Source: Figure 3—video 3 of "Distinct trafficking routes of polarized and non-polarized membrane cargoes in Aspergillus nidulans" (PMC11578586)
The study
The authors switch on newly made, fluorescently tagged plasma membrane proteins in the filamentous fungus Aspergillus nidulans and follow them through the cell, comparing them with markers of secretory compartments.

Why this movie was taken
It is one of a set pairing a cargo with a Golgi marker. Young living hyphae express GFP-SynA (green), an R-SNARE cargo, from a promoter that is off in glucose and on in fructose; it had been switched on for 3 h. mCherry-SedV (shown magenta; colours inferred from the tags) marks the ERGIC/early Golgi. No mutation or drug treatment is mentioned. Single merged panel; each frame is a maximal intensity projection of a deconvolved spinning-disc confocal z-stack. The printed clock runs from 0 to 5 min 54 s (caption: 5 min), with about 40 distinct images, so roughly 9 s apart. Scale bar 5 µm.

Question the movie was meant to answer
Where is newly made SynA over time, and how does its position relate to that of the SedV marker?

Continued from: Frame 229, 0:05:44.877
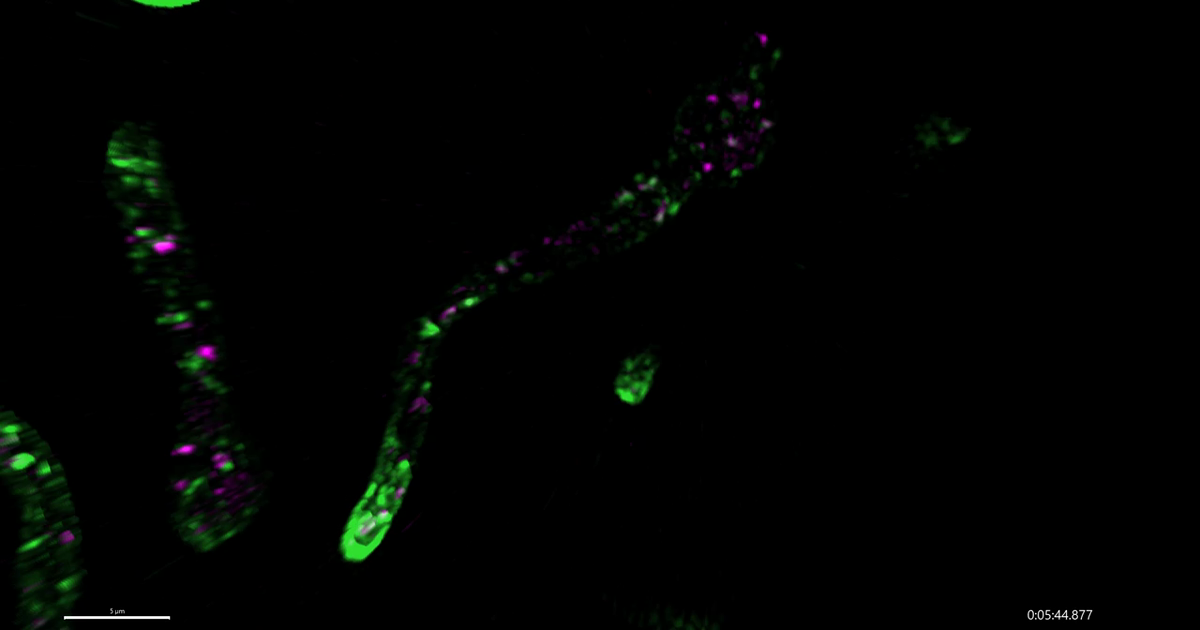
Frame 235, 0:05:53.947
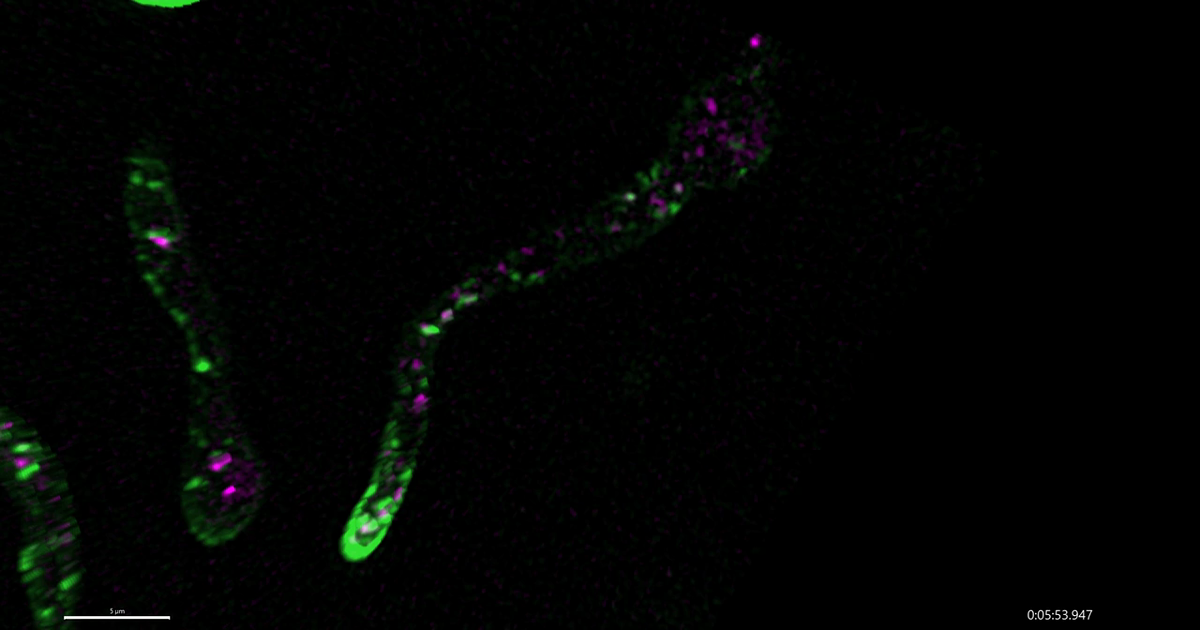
SynA's polarized surface pool lasts to the end: the central germling's apical cap keeps its shape, and once the slow drift shared with neighbouring hyphae is allowed for, the tip has advanced no more than about 0.1 µm in nearly six minutes. Rapidly growing hyphae of this species extend about 1 µm per minute (PMC5880334), so this tip is effectively paused. Behind it, a SynA punctum and a SedV compartment still sit side by side at the bend, and a SedV cisterna persists tipward of it.

Other differences are unsafe to read as trafficking. Two isolated hyphal profiles vanish or nearly vanish, the left hypha's end is cut back and its septum-like band is largely lost within 9 s, while background noise appears over most of the field, so this last stack probably lacks some focal planes. The mid-hypha switch from SedV to SynA therefore cannot count as maturation.

If the projection is indeed thinner, it is informative: SynA faintly outlines the left hypha's sides and swollen end, suggesting some lies at the lateral membrane. SynA also still abuts SedV in the upper hypha and overlaps it inside the tip, making superposition somewhat less likely there. Overall, early Golgi overlap remains partial, consistent with transit rather than accumulation.

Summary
Newly made SynA is a Golgi-dependent cargo in other work (PMC9021693), passing from the ER through scattered secretory compartments to the plasma membrane. At growing tips, exocytosis, endocytosis behind the apex and recycling keep such cargo polarized (PMC5880334). After 3 h of induction, that polarity is already established: SynA lines the central germling's apex and fades rearward from 0:00 to 5:54. The cap keeps its outline, but its interior changes. A spot with SedV-channel signal inside the densest SynA, about 0.4 µm from the apex, weakens after the first minute and is gone by about 3:00; the densest SynA area then shrinks by about a fifth. SynA also forms a septum-like band across a neighbouring hypha. It stays in place, dims by about a fifth, and is largely lost only in the final, probably incomplete stack.

Behind this surface pool, SynA puncta rearrange between time points 9 s apart, while some SedV-marked early Golgi elements hold position for tens of seconds or longer. Overlap is strong near the bend of the central germling at 1:13 and resolves by 1:49. Near its swollen end, an element that is SedV-only from 1:40 to about 3:10 gains SynA from 3:28, peaks at 4:50 and becomes SynA-dominated by 5:08. Elsewhere SynA replaces SedV or the reverse, so cargo transit, cisternal maturation and neighbours separating all remain possible.

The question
The movie answers this partly. It clearly shows SynA concentrated at the apical surface, with additional cytoplasmic puncta, throughout. SedV puncta extend from the swollen ends toward the tip but never form the apical cap. Most SynA signal is separate from or beside SedV: about one SedV punctum in six has a SynA peak within 0.2 µm, against about one in sixteen when one pattern is displaced. By the same measure, about two in three late Golgi (PHosbp) puncta meet SynA in the study's companion movie. Visible SynA compartments are therefore mostly beyond the early Golgi, as expected if cargo crosses it quickly or if many puncta are recycling through late Golgi. The overlap seen exceeds chance but does not prove the route: projection superimposes depths and 9 s intervals prevent carrier tracking. Starting after 3 h, the movie also misses the first cargo wave and cannot separate new from recycled SynA.

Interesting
1. The central germling keeps its apical SynA cap while its tip advances no more than about 0.1 µm in six minutes, once drift shared with its neighbours is allowed for. Polarity may outlast elongation, with delivery and retrieval balanced in a paused tip. The fading of the dense apical spot could be a Spitzenkörper-like cluster dispersing. Confidence is high for the pause, low for the mechanism. Longer brightfield imaging, a Spitzenkörper marker, photobleaching of the cap and endocytosis mutants would test this.

2. SynA marks a persistent septum-like band, so secretion may also serve cross-walls. The chitin synthase ChsB, which shares SynA's apical location, is known at forming septa (PMC4425547). The band lies close to a rounded hyphal end, so obliquely viewed tip membrane is an alternative. Confidence is low to moderate that it is a septum, low that SynA is delivered there directly. Calcofluor staining, a septin or actomyosin ring marker, and photobleaching the band would test this.

3. One SedV element near the central germling's swollen end stays SynA-poor for over a minute, then fills with SynA and loses SedV over the next two minutes. That is the order of cargo loading followed by maturation, but slower than the roughly 60 s that the early Golgi tether Uso1 stays on its puncta (PMC10275640). It may be a fixed site holding successive cisternae. Confidence is moderate for the sequence at that place, low that it is one cisterna, because the element dims and changes shape at 2:52 and 3:56. Fast volumetric imaging with late Golgi and ER exit site markers, following a synchronized cargo pulse, would test this.

